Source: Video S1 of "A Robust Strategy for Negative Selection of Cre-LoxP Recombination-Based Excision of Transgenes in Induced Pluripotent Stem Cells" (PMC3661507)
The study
The authors reprogram mouse embryonic fibroblasts into iPSCs with one loxP-flanked lentiviral cassette (Myc, Klf4, Oct4, Sox2 plus HSV-tk), use transient Cre recombinase and ganciclovir to select cells that have lost the cassette, and test whether these cells can form the three germ layers.

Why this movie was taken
It belongs to the mesoderm (cardiac) differentiation test of transgene-excised iPSCs. Cells were grown as hanging-drop embryoid bodies for 2 days with ascorbic acid, then moved to a gelatin-coated surface. The cells carry a Myh6-GFP reporter (GFP from the alpha-myosin heavy chain promoter), but this movie is phase contrast only: a single greyscale panel, no fluorescence. A companion movie shows GFP. Which clone, the exact day of filming, frame interval and scale are not stated, and no clock or scale bar is visible in the frames supplied. Many frames are duplicates (about 74 distinct of 276).

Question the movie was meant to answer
Do cells in this differentiated culture move, and if so where in the field, in what manner and with what timing?

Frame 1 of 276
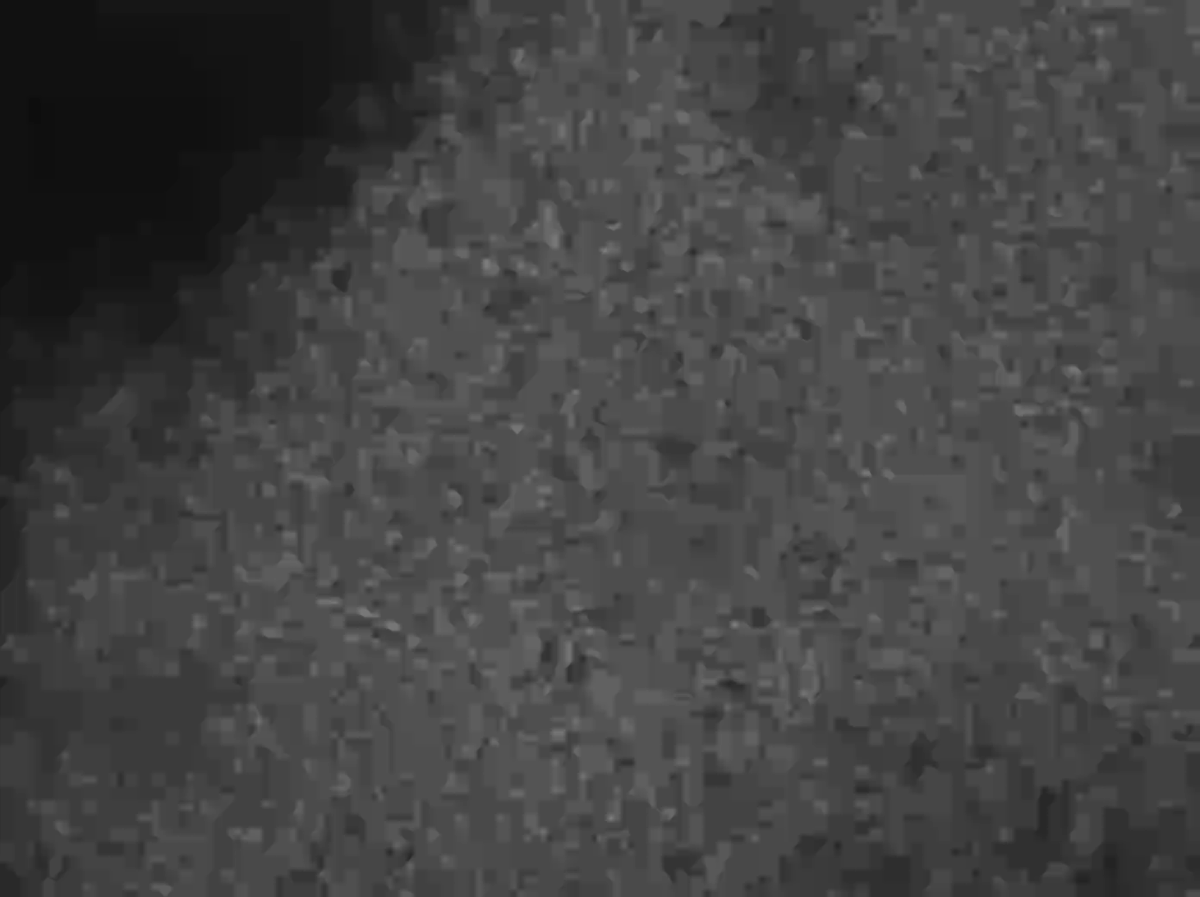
These cells descend from mouse iPSCs whose reprogramming cassette has been cut out by Cre, so any heart muscle they form must come from their own genes. In hanging drops, such cells aggregate into embryoid bodies, where they signal to one another much as in an early embryo. Some become mesoderm and then cardiac progenitors, a step ascorbic acid is known to favour. Once plated on gelatin, the aggregates attach and spread as a mixed outgrowth. Cardiomyocytes that arise there build sarcomeres, with alpha-myosin heavy chain (Myh6) among the motors. In working heart cells, each action potential lets calcium in, calcium release from internal stores amplifies it, and myosin pulls on actin; gap junctions pass the excitation on, so a patch beats together and tugs its passive neighbours. Rhythmic shortening would therefore test function, beyond reporter expression.

At this moment, a crowded, probably multilayered cell mass fills most of the field, seen as continuous mottled phase texture without clear cell outlines, partly because compression blurs them. The dark corner may be a thicker aggregate blocking light, or merely uneven illumination. A single still cannot reveal contraction, and without GFP no cell here can be called a cardiomyocyte yet.

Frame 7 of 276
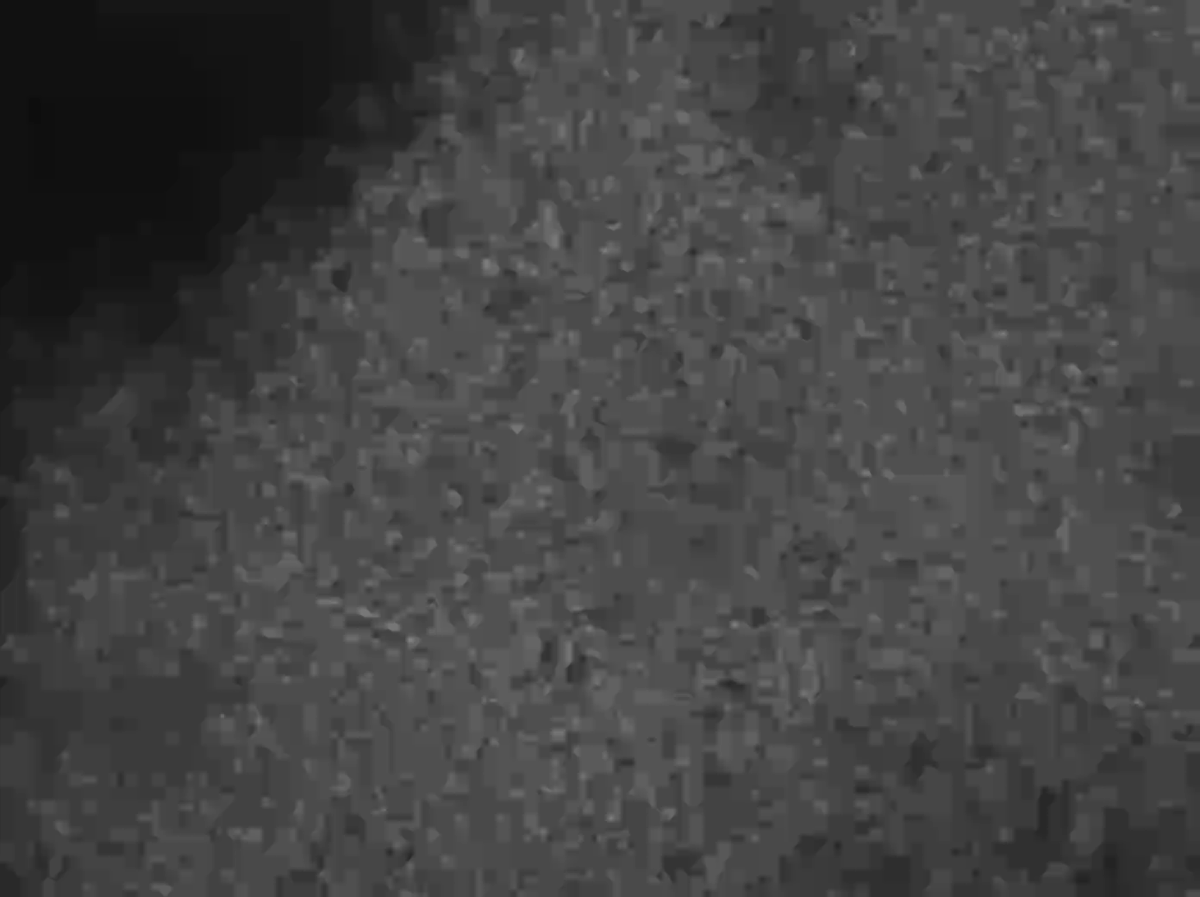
The cell mass holds still over this interval. The refractile spots and dark gaps between cells, including those along the edge beside the dark corner, keep their positions relative to one another. The slight sharpening of fine texture is compression filling in detail rather than cells moving.

This stillness does not argue against working heart muscle. Cardiomyocytes spend part of each cycle relaxed: calcium is pumped back into the sarcoplasmic reticulum and out of the cell, myosin loses its access to actin, and the tissue rests until a pacemaker-like cell fires again. With so many duplicated frames, this step may hold only one or two new images, so it could fall entirely within such a pause. Equally, this part of the outgrowth may contain no contractile cells, or their shortening may be too small to see. For now, the resting positions give a baseline against which any later tug can be judged.

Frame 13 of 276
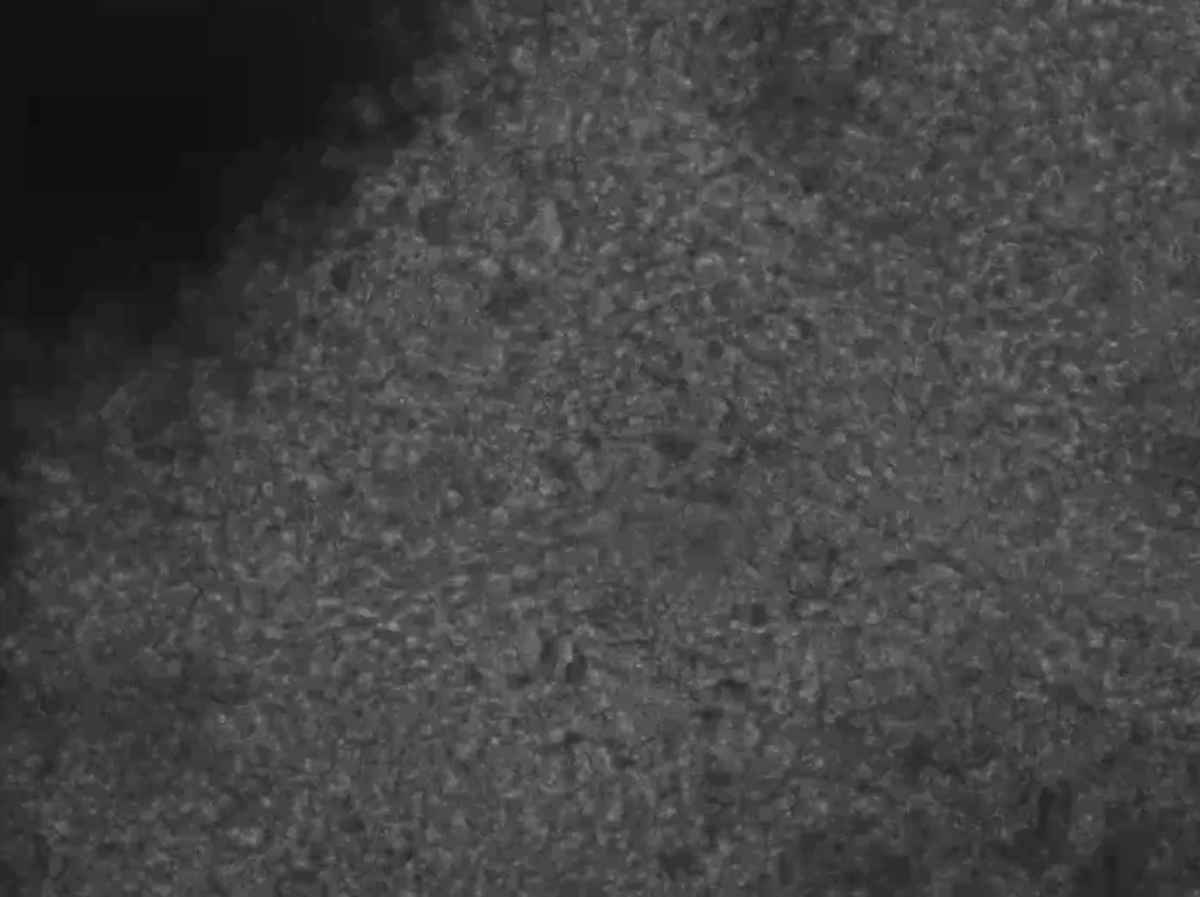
The outgrowth still shows no contraction between these two moments: the paired dark gaps below the centre, the bright elongated body nearer the dark corner and the gaps along that corner's edge all keep their places. The change in texture is mostly the video encoding resolving detail, so it says nothing about cells moving or maturing.

What now shows is a dense, fine-grained layer of closely packed, probably overlapping cells, continuous across the field with no obvious open gaps. Such packing would suit coordinated beating if cardiomyocytes are present, since contacts could carry both current and pull, but phase texture cannot reveal gap junctions or sarcomeres. Non-cardiac cells would look much the same.

The earlier stillness was weaker evidence than I implied, because the coarse image could have hidden small twitches. This frame is a better resting reference, though two samples could both fall between beats.

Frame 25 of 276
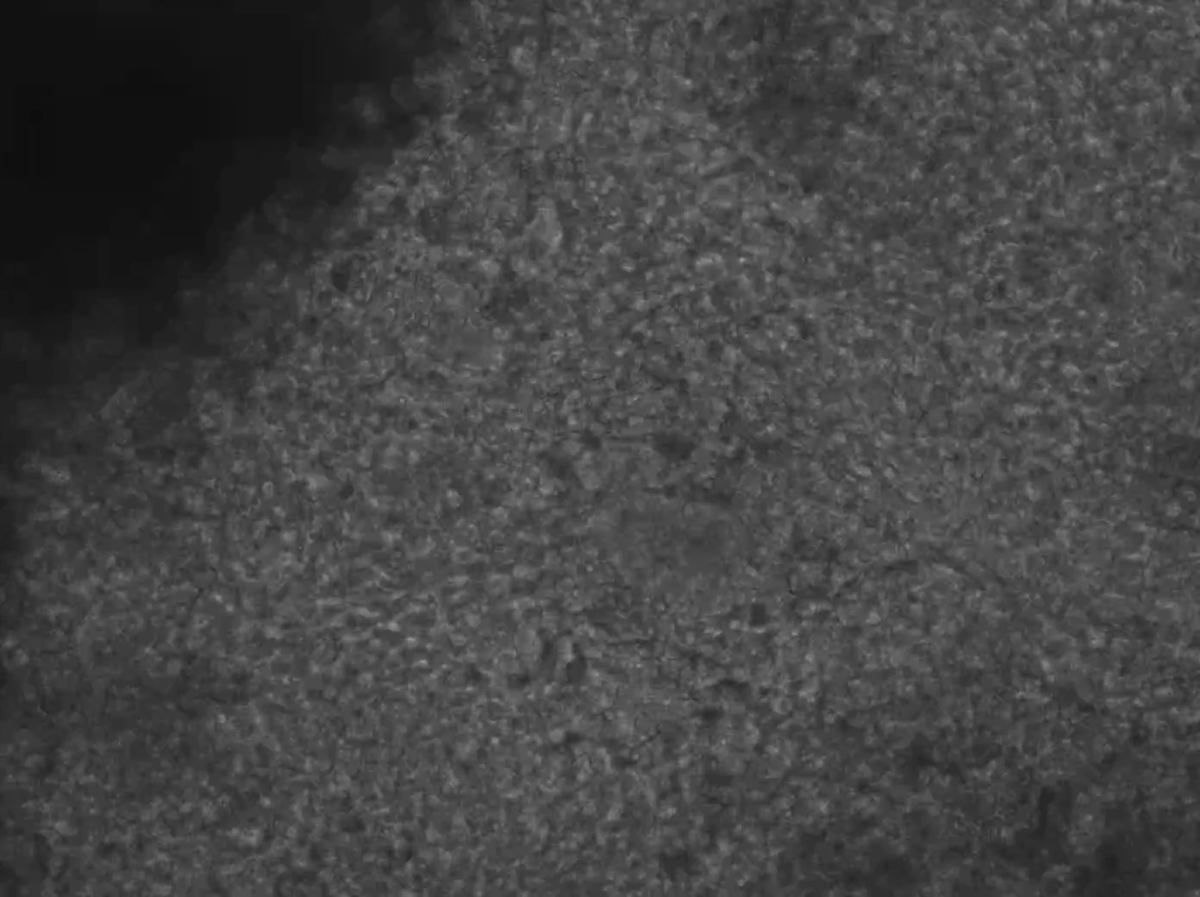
The central outgrowth stays mechanically quiet: no patch of cells there shortens and recoils during this interval. The paired gaps below the centre, the elongated body near the dark corner and the gaps around the smooth patch all keep their places and spacing.

At the very end, however, a small islet of cells beyond the far foot of the arched line, at the margin away from the dark corner, shifts slightly outward, and the outer end of the arch follows by a fraction of that. The shift is small and the image is still coarse, but it is confined to that margin, so it may be the first cells of a beat beginning to shorten before the main patch does. The arched line, now easier to see, may be a fold, a long cell or the border between overlapping sheets.

The quiet in the centre says little about whether heart cells are present, because duplication leaves only two new images here. Mouse stem cell-derived cardiomyocytes can beat around 43 times a minute (PMC4575154), so at ordinary video speed this whole stretch could fit within one relaxed phase.

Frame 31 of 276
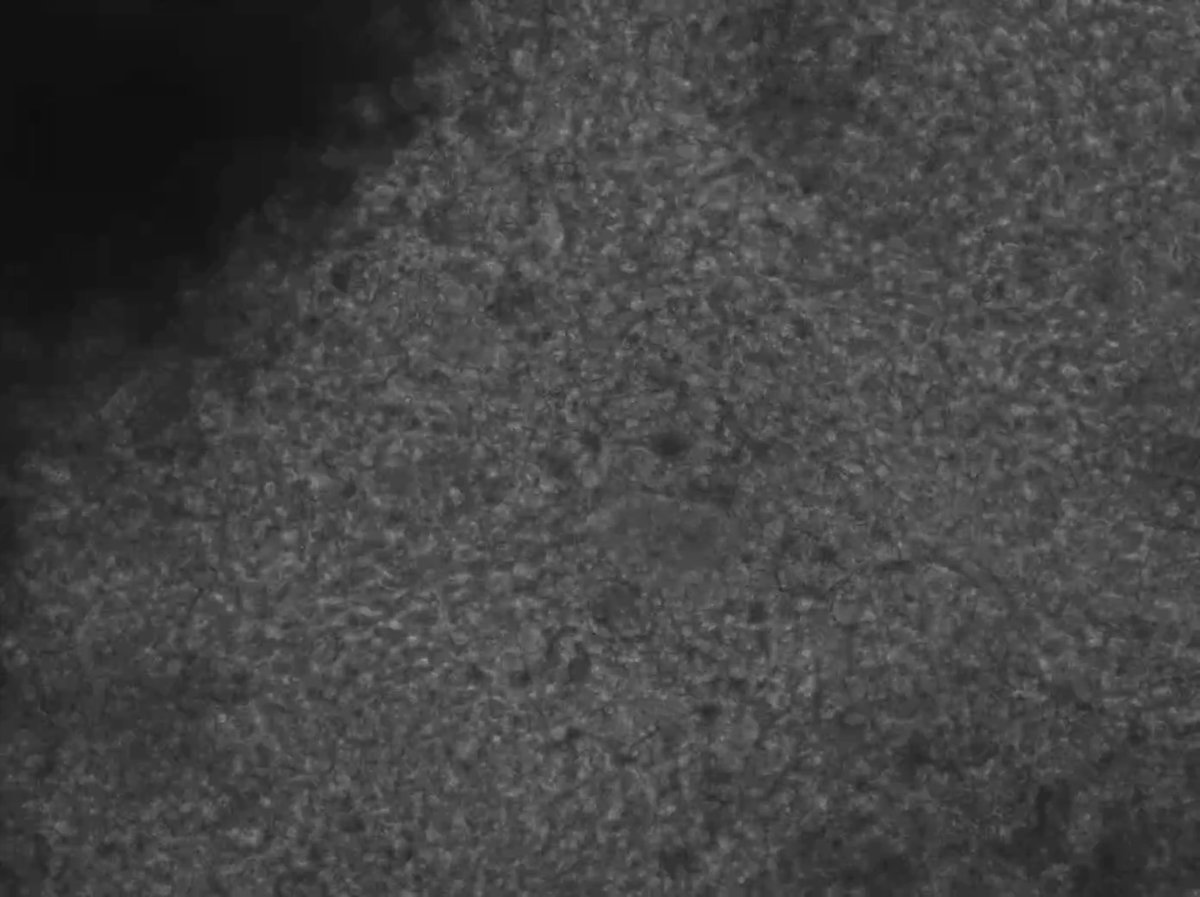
The outgrowth contracts: cells over more than half the field are drawn together toward a point just beyond the larger dark gap, on its dark-corner side. The arched line and the streaks above it slide inward, the smooth patch is pulled up and inward from its far side, and the gap pair and its neighbours move inward from the opposite side. The layer beside the dark corner's edge barely moves, and the far flank of the culture does not move at all, so this is a local pull and not drift.

The pull is greatest on the arch side of the smooth patch, where cells are carried roughly 2 to 4 per cent of their distance from the meeting point. A dark, rounded area appears below the smooth patch, the left gap of the pair narrows and hooks over, and a dark slit to its right fades. These local changes suggest that the thick layer also tilts or bulges through focus as it is gathered in.

A coherent inward pull that develops between two successive images is what coupled cardiomyocytes would produce after a calcium rise, and it is far too fast and too convergent for crawling. Recoil, and then repetition, would make a heartbeat the firm reading; neither is shown yet.

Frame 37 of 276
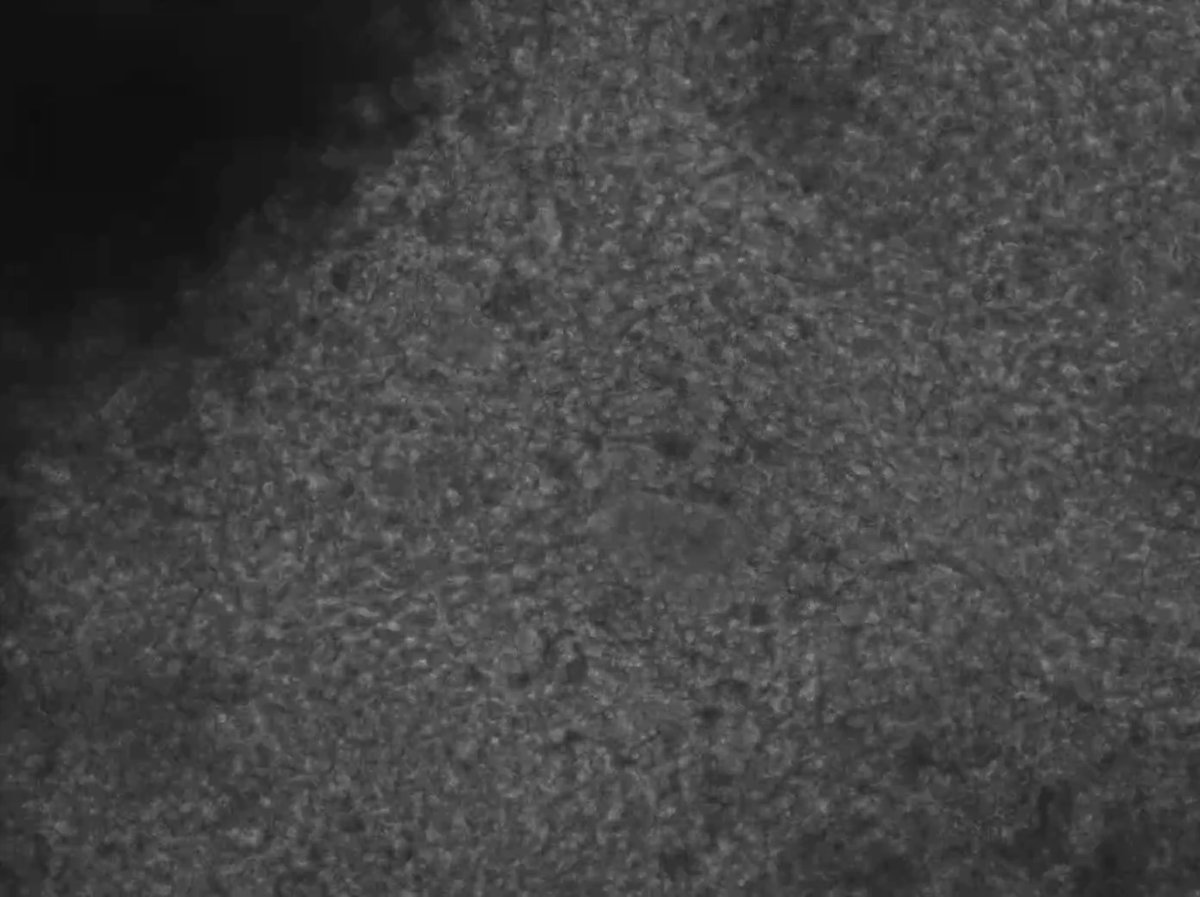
The outgrowth recoils, completing the first contraction and release. The cells that had been drawn in spread outward again along the same paths: the arched line and its streaks slide back, the smooth patch moves down and toward the arch, and the gap pair withdraws from the centre. The dark, rounded area beneath the patch softens as the layer settles back toward its earlier level, while the edge beside the dark corner hardly moves.

About four-fifths of the displacement is recovered in this one step, so the layer is not quite back at rest. Probably calcium is being cleared, myosin releases actin, and stretched neighbours and adhesions pull the patch open again.

The strongly contracted form appears in only one new image, so if playback is near real time it lasted less than about 0.4 seconds, as a cardiac twitch would. Movement that reverses along its own path argues against crawling, and the opposite directions on opposite sides of the patch argue against an encoding effect. One cycle does not yet show a rhythm.

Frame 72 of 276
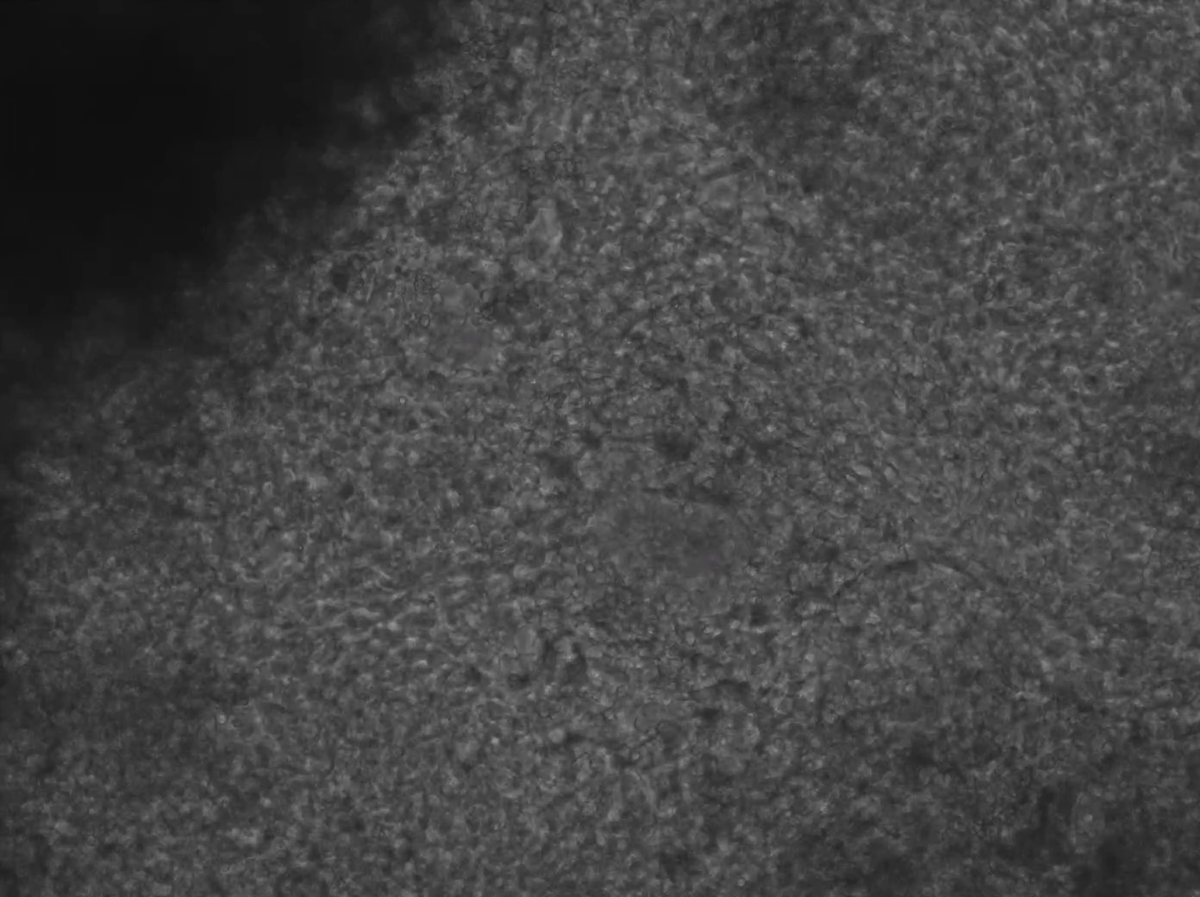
The outgrowth finishes relaxing and then rests. After the fast recoil the cells creep back the last part of the way: the streaks above the arch, the arch itself and the smooth patch still lie slightly inward at first, and they settle to a steady position within about half a second to a second if playback is near real time. The rounded area fades and the arched line becomes crisper as the layer settles. No new contraction appears.

This slow tail after a fast release is what a strained, viscous layer would do: elastic neighbours return most of the displacement, then matrix and crowded cells yield more slowly. A slow tail of calcium clearance could add to it, and video compression refining detail after a fast movement could mimic part of it.

The cells end within a fraction of a pixel of where they started before the contraction, so adhesions seem to have stored the strain without slipping. Any heart cells here are now probably in diastole. About 1.2 seconds pass in this interval, which is within the usual pause between beats of slow-firing cells, so the quiet does not argue against beating.

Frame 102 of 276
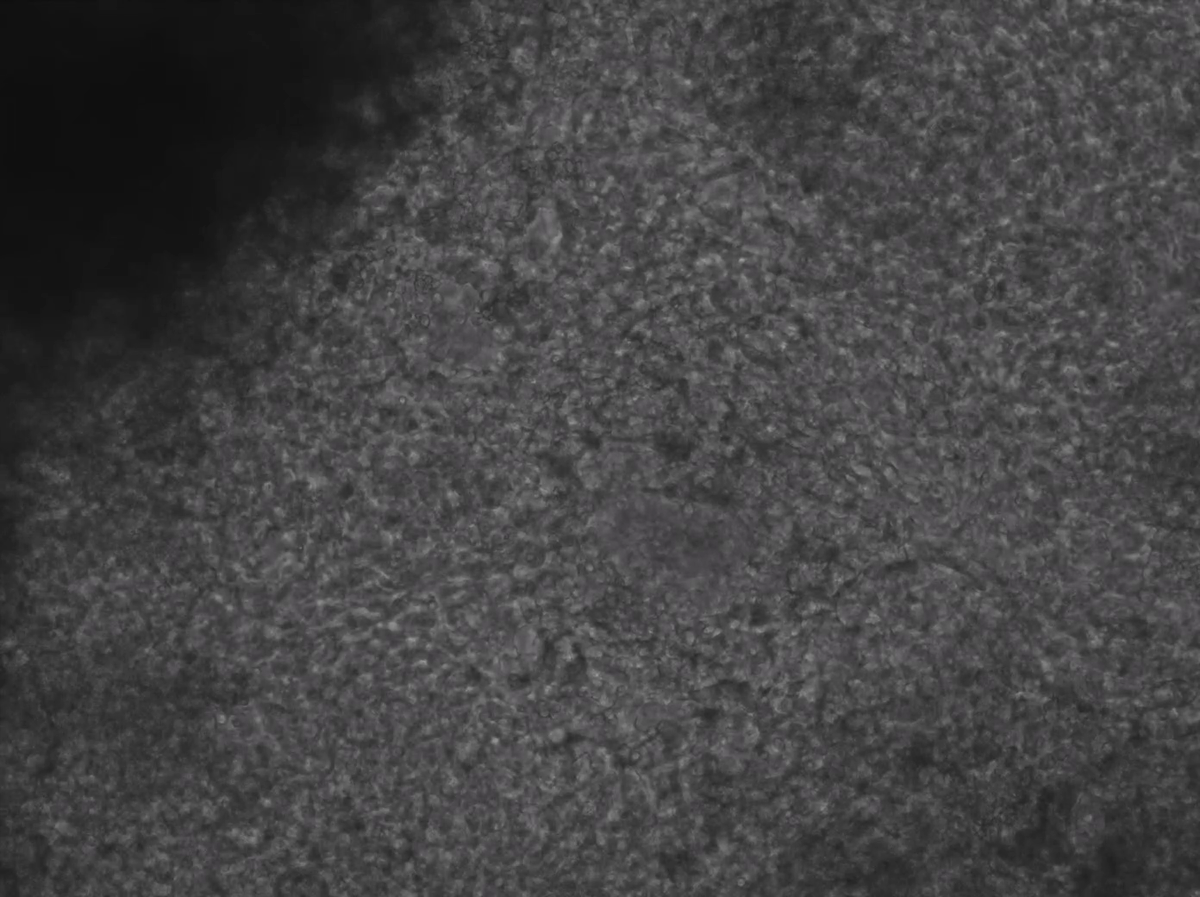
The outgrowth probably beats once in this interval, with most of the twitch falling between two new images. Soon after the start the whole layer appears slightly drawn in toward the centre: the arch, its streaks, the smooth patch and the cells near the dark corner's edge are all displaced inward together by a small amount, then creep back to their resting places over about half a second if playback is near real time.

The size, pattern and slow return of this displacement resemble the last stage of the recoil seen after frame 37, which suggests that the camera caught only the tail of a twitch that had already released. The marginal islet shows no such shift. A much weaker, unfinished contraction is the main alternative, since the fully contracted form is not shown. New images come only about five times a second, and one may have been lost, so a short twitch can be missed.

Because no contracted image precedes it, this slow return cannot be the video codec's leftover from one. It supports a real, viscous settling of the strained layer. For the rest of the interval the cells hold still, as they would in diastole.

